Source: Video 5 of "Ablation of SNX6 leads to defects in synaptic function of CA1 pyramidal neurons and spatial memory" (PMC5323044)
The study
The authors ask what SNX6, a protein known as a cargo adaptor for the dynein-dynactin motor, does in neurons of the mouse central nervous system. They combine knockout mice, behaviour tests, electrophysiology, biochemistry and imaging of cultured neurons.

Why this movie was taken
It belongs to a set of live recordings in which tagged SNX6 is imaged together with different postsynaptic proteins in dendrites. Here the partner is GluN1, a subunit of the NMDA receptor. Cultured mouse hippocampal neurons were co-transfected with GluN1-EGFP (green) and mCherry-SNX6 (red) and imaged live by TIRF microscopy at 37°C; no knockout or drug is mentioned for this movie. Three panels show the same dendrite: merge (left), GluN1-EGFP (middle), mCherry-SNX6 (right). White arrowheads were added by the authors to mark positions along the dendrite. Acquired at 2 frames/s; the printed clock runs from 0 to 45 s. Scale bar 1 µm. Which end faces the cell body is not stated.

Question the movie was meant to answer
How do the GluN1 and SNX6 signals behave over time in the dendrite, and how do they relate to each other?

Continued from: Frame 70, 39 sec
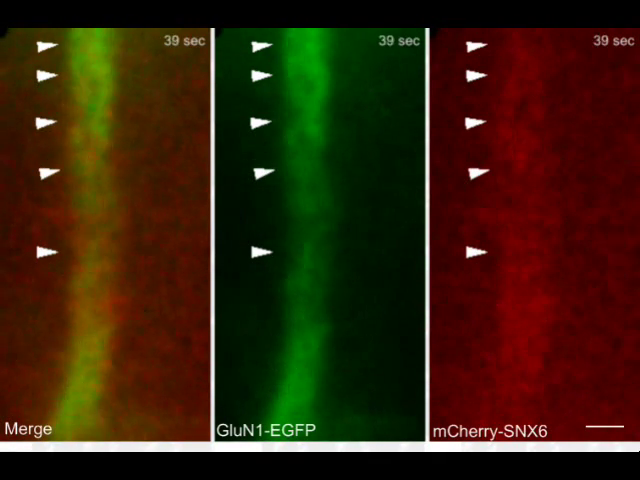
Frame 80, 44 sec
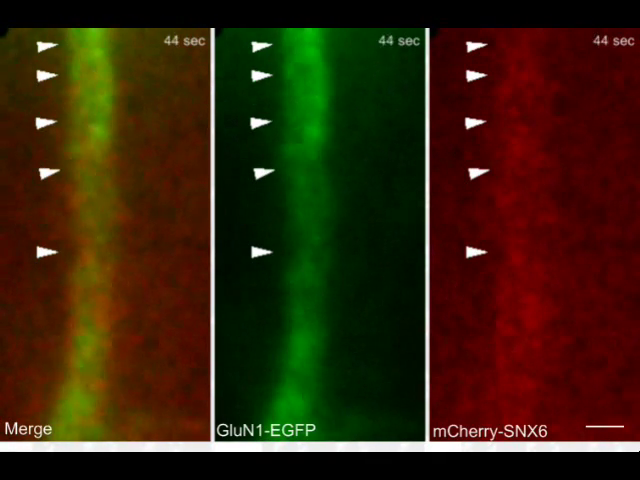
The receptor pool at the bend recovers only slightly after fading. GluN1 brightens there at 40 s, on the arrowhead-facing margin about 4 µm past the fifth arrowhead, softens by 42–43 s, and is mildly rounded at 44 s, without regaining its 33–36 s strength. Endosomes or ER shifting in depth within the TIRF layer could cause this, but at this level it is hard to separate from the pool's ordinary unevenness. The GluN1 carrier is still faintly visible about 0.9 µm past the fifth arrowhead at 40–41 s and becomes uncertain after that, having crept forward very little since 30 s. GluN1 in the stretch past the fourth arrowhead is now about a third higher than at the start, so the smooth pool has slowly filled part of the gap. A small GluN1 concentration just past the third arrowhead at 44 s stays local.

SNX6 again concentrates about 1.7–1.9 µm past the fifth arrowhead at 41 s, which supports a standing endosomal pool. It also stays raised between the third and fourth arrowheads, with a bright grain there at 40 and 42 s. A streak beside the fifth arrowhead at 42 s does not move on. None of these accompanies the carrier.

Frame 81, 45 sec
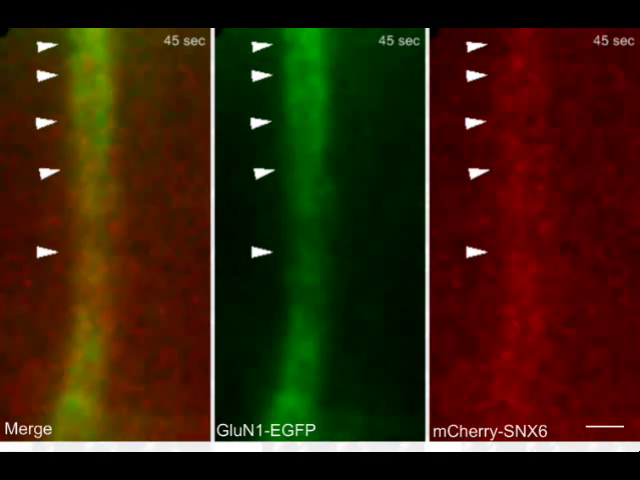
The dendrite ends the recording with its main receptor pools in place and its GluN1 carrier no longer distinguishable. The small GluN1 concentration just past the third arrowhead melts into the upper shaft by 45 s, and the carrier's last faint site, about 0.9 µm past the fifth arrowhead, blends into the shaft. The bend keeps a mild rounded GluN1 enrichment, no stronger against the shaft than its usual unevenness. SNX6 rearranges into scattered grains, and its enrichments look looser in this last frame, which alone does not mean release from membrane.

Over 45 s, one GluN1 carrier is the clear case of transport. It probably reversed near the first arrowhead, ran toward the bend at about 0.4–0.5 µm/s, stalled past the fourth arrowhead, ran again at 0.5 µm/s to the fifth, and then crept. A weak SNX6 excess moved with it at 5–9 s, which supports SNX6 on the carrier during that run. The excess was not detectable over most of the rest, so SNX6 may have left the carrier or fallen below what this dim signal can show.

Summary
Neurons supply synapses with NMDA receptors from several GluN1 pools: ER, moving carriers, endosomes and surface membrane. SNX6 can bind curved endosomal membrane and the dynactin subunit p150Glued (PMC2714578), so it could link such carriers to dynein. In this dendrite most GluN1 formed a smooth, slowly changing pool, rich near the upper arrowheads and at the bend and dim between. One compact GluN1 carrier could be followed along the arrowhead-facing margin for most of the movie. It drifted from the first arrowhead to the edge of view (0–3 s), probably reversed, ran toward the bend at about 0.4–0.5 µm/s (5–9 s), continued as a faint spot and stalled about 0.3 µm past the fourth arrowhead (15–17 s). It then crept on (18–22 s), ran again at 0.5 µm/s to the fifth arrowhead (22–24 s), and crept to about 0.9 µm beyond it by 41 s. A separate GluN1 enrichment at the bend was strong at 33–36 s and faded in place by 39 s. SNX6 stayed weak and grainy, with a recurring enrichment about 1.7 µm beyond the fifth arrowhead and a slow rise between the third and fourth arrowheads.

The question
The movie answers this partly. GluN1 behaves as a large standing pool plus one stop-and-go carrier whose path matches the row of arrowheads. SNX6 shows no punctum that stands out by eye, but during the first run (5–9 s) it is raised by about 17% at the carrier's position at each moment and not at the same sites a second earlier or later. That supports some SNX6 moving with GluN1. Leakage of EGFP is unlikely, since bright GluN1 at 0 s and at the bend had little SNX6 signal, but it is not fully excluded. From 10 to 23 s no SNX6 excess is detectable, and the overlap at 24–26 s is only suggestive because brighter SNX6 grains lie close by. One carrier and a dim mCherry signal therefore show association during one run, not throughout the journey, and do not show that SNX6 or dynein drives it. SNX6's clearest standing enrichment lay where GluN1 was dim.

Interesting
1. The carrier reversed, ran, stalled past the fourth arrowhead, then ran again at its former speed. Vesicles with dynein and kinesin bound can pause and reverse through a tug-of-war (PMC10662051); a tether, perhaps near a synapse, is the alternative. I am confident of the stall and restart, fairly sure of the reversal and unsure of the cause. Image it with microtubule, postsynaptic and ER markers, and inhibit dynein or kinesin acutely.

2. SNX6 rose with the carrier at 5–9 s and was undetectable during the later stall. SNX6 might leave when the carrier stops, or the carrier might simply sit deeper. Confidence is moderate for the first part and low for the second. Record many carriers with a brighter SNX6 tag, include a GluN1-EGFP-only control for leakage, and compare runs with pauses.

3. SNX6 recurred about 1.7 µm past the fifth arrowhead, most clearly from 25 s, and rose between the third and fourth arrowheads by roughly 15% over the movie. Stationary endosome clusters or thicker cytoplasm nearer the coverslip could explain both. Confidence is moderate that they are real and low as to the cause. Co-image endosomal markers and a volume-filling dye, and compare wild-type SNX6 with a membrane-binding mutant.

